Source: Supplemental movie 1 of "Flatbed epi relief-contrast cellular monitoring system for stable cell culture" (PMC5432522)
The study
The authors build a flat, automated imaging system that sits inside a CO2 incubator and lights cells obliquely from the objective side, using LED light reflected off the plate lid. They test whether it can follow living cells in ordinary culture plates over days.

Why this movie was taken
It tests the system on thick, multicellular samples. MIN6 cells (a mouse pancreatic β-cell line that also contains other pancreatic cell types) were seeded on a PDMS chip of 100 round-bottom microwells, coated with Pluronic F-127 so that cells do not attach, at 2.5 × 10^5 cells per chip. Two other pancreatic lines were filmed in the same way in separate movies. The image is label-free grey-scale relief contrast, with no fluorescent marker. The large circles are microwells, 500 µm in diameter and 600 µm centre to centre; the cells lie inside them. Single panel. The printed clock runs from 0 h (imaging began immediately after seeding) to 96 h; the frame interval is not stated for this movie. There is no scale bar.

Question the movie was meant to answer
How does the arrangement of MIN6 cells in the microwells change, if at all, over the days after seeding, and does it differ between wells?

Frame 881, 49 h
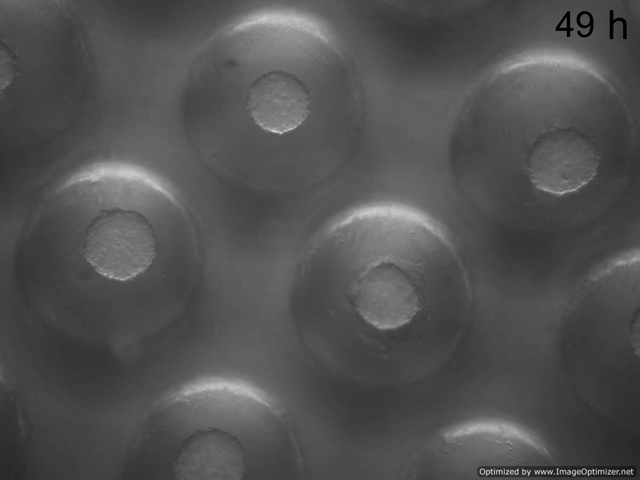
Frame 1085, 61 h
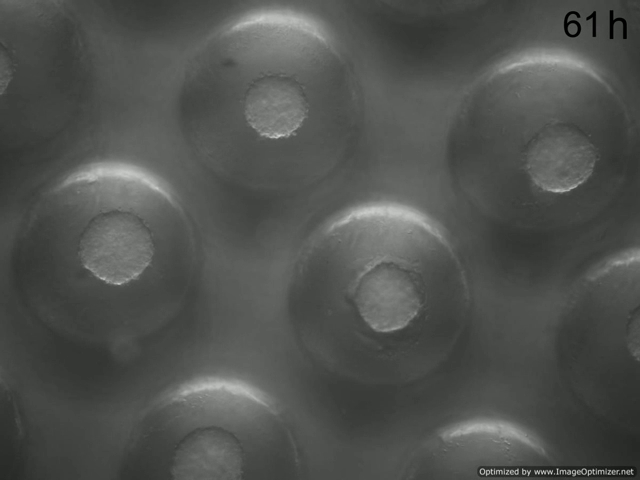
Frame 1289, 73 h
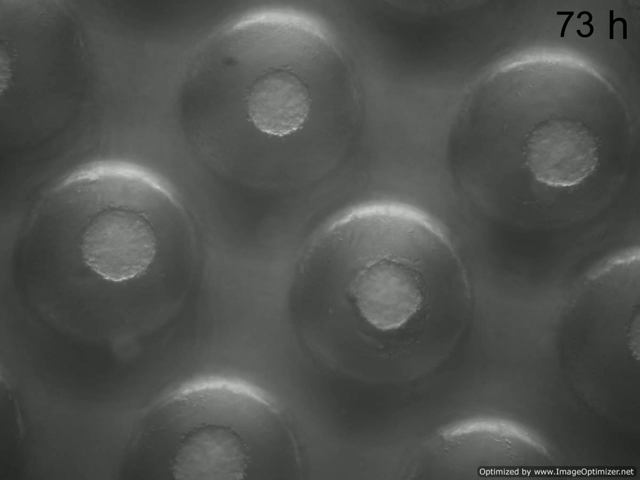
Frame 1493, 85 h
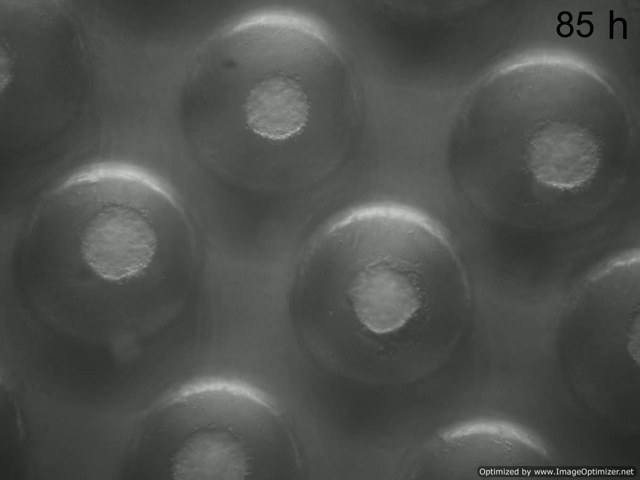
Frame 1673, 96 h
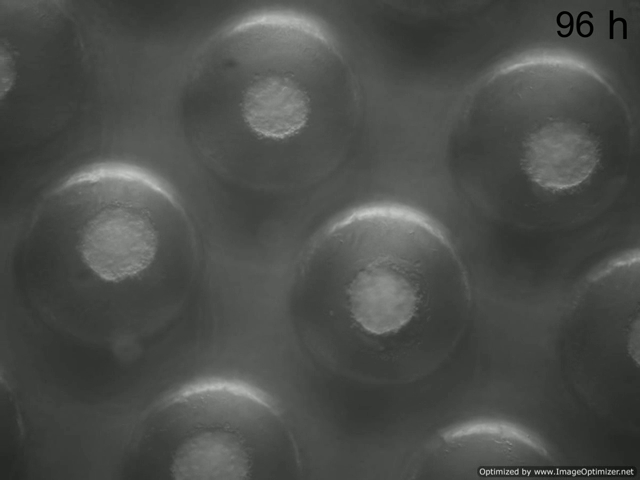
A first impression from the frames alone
Mature aggregates rotate in opposite senses between about 62 and 74 h. Surface texture turns about 40° in one well and about 35° in the opposite sense in another, while the left body hardly turns (notes). Opposite senses argue against one common swirl. Persistent rotation of epithelial spheroids driven by collective cell motility is known in other systems. Whether MIN6 bodies on a non-adhesive wall do this is not established by the background.

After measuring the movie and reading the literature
Cell balls turn in fits and starts
In one chip of non-stick wells, three of the four fully visible balls of insulin-producing cells turned as solid bodies about the vertical axis, each on its own, with pauses, sudden slips and reversals; what turns them is unknown.

What cannot be settled comes first: no fixed, inhibited or cell-free control exists, so the cause of the turning is untested, and the other two movies cannot confirm it.

What is seen: between about 62 and 73 h, 2 of 4 bodies make large opposite turns. The upper one turns anticlockwise by 38-40 degrees and the upper-right one clockwise by 32-36; the left hardly turns and the middle turns 4-11. The first reader's angles are right. After removing stage drift, inner texture, outer texture and rim buds give the same angles, and unrelated frames do not match. The visible face therefore turns as a solid body, about the vertical axis; the method recovers imposed tilts but finds almost none in the window.

Following the bodies from 20 to 96 h changes the meaning. Three of four pause, reverse and take steps above 5 degrees; 0 of 22 such steps are shared by two bodies. The largest comes just at the end of the reported window: the upper body swings back 21 degrees in about 11 minutes while the other three stay still. Its net turn from 62 to 74 h is only 19 degrees.

Opposite senses and unshared steps support the reader's argument against a common swirl. Persistent, motility-driven rotation is not established. The fast slip, about 34 um of rim travel, is too quick for ordinary crawling and suggests a weak contact letting go. But evidence also runs the other way: in 3 of 4 bodies the longest 12 h excursion exceeds that of shuffled steps, upper-right steps are correlated in time, and in the middle body large steps do not go with shifts. Small jitter is of the size that thermal motion would give a free ball; the long runs and the slip are larger. I lean to stick-slip turning of a loosely resting body (about 45%), with an active cell contribution quite possible. Net angles over the whole record are less sure than those in the window, since chains at different lags disagree for the middle body.

The paper reports only compaction, diameter and dissociation. The nearest opened work shows stochastic rotation of smaller spheroids in matrix; neighbour-independent organoid rotation is also known. What is left is the setting, a solid MIN6 aggregate on a non-adhesive wall, and the slips. It rests on four bodies on one chip: a modest new case of a known kind.

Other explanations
1) Collective cell traction turning the body against the wall (about 30%; may coexist with stick-slip). For: the persistence in 3 of 4 bodies; upper-right's 62-73 h run (p 0.0005, window chosen after seeing it). Against: the 62-73 h net is not unusual for upper once the slip-back is included (p 0.195), left (0.139) or middle (0.693); reversals in the 3 mobile bodies; no centre-to-rim shear; a 21-degree slip. Test needed: myosin or actin inhibition; not possible here.
2) Thermal or fluid agitation alone (about 15%). A free 92 um sphere would diffuse about 1.1 degrees per 10.7 min and 9 degrees per 12 h (calculated; wall drag would lower this). Measured step rms is 0.4-1.8, so jitter is of thermal size; 32-40 degree runs and a 21-degree slip exceed it. Fluid flow in the incubator was not measured. Test needed: fixed aggregates or beads.
3) Plate disturbance or common swirl (about 5%): 0 of 22 large steps shared; but small correlations up to 0.23 in the window.
4) Relief, drift or tracking artefact (about 3%) for the 62-73 h turning: three rings agree, rims register, left body is still.

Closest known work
Nearest opened: PMC10039078 (passages): MCF10A spheroids in matrix make stochastic global rotations. Same: whole-body turning at fluctuating rate. Differs: 15-40 um radius, embedded in collagen/Matrigel or similar matrix, cell nuclei tracked. Left as new: solid MIN6 aggregates, about 92 um radius, on a non-adhesive wall, turning about the vertical axis with abrupt slips.
PMC7903752 (opened, passages): pancreas and cholangiocarcinoma organoids; one rotates while its neighbour does not. Differs: epithelial monolayers in matrix culture.
PMC10419262 (opened, passages): spheroids drift and fuse in concave agarose wells; no rotation in the passages found.
PMC6514079 (not opened; abstract): chick intestinal organoids rotate in Matrigel. PMC12714399 (not opened; abstract): rotational migration and matrix adhesion.
No hit on stick-slip spin of beta-cell aggregates, but the search covers titles and abstracts only.

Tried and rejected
Rolling in the window: tilt does not accumulate. Surface streaming: centre and rim agree. Common knock: 0 of 22 large steps shared. A steady one-way spin over 20-96 h: rejected for upper, upper-right and middle, which reverse; the left body drifts slowly clockwise, +28 degrees. Wide 3D search timed out without result and was replaced by a wide search about the vertical axis.

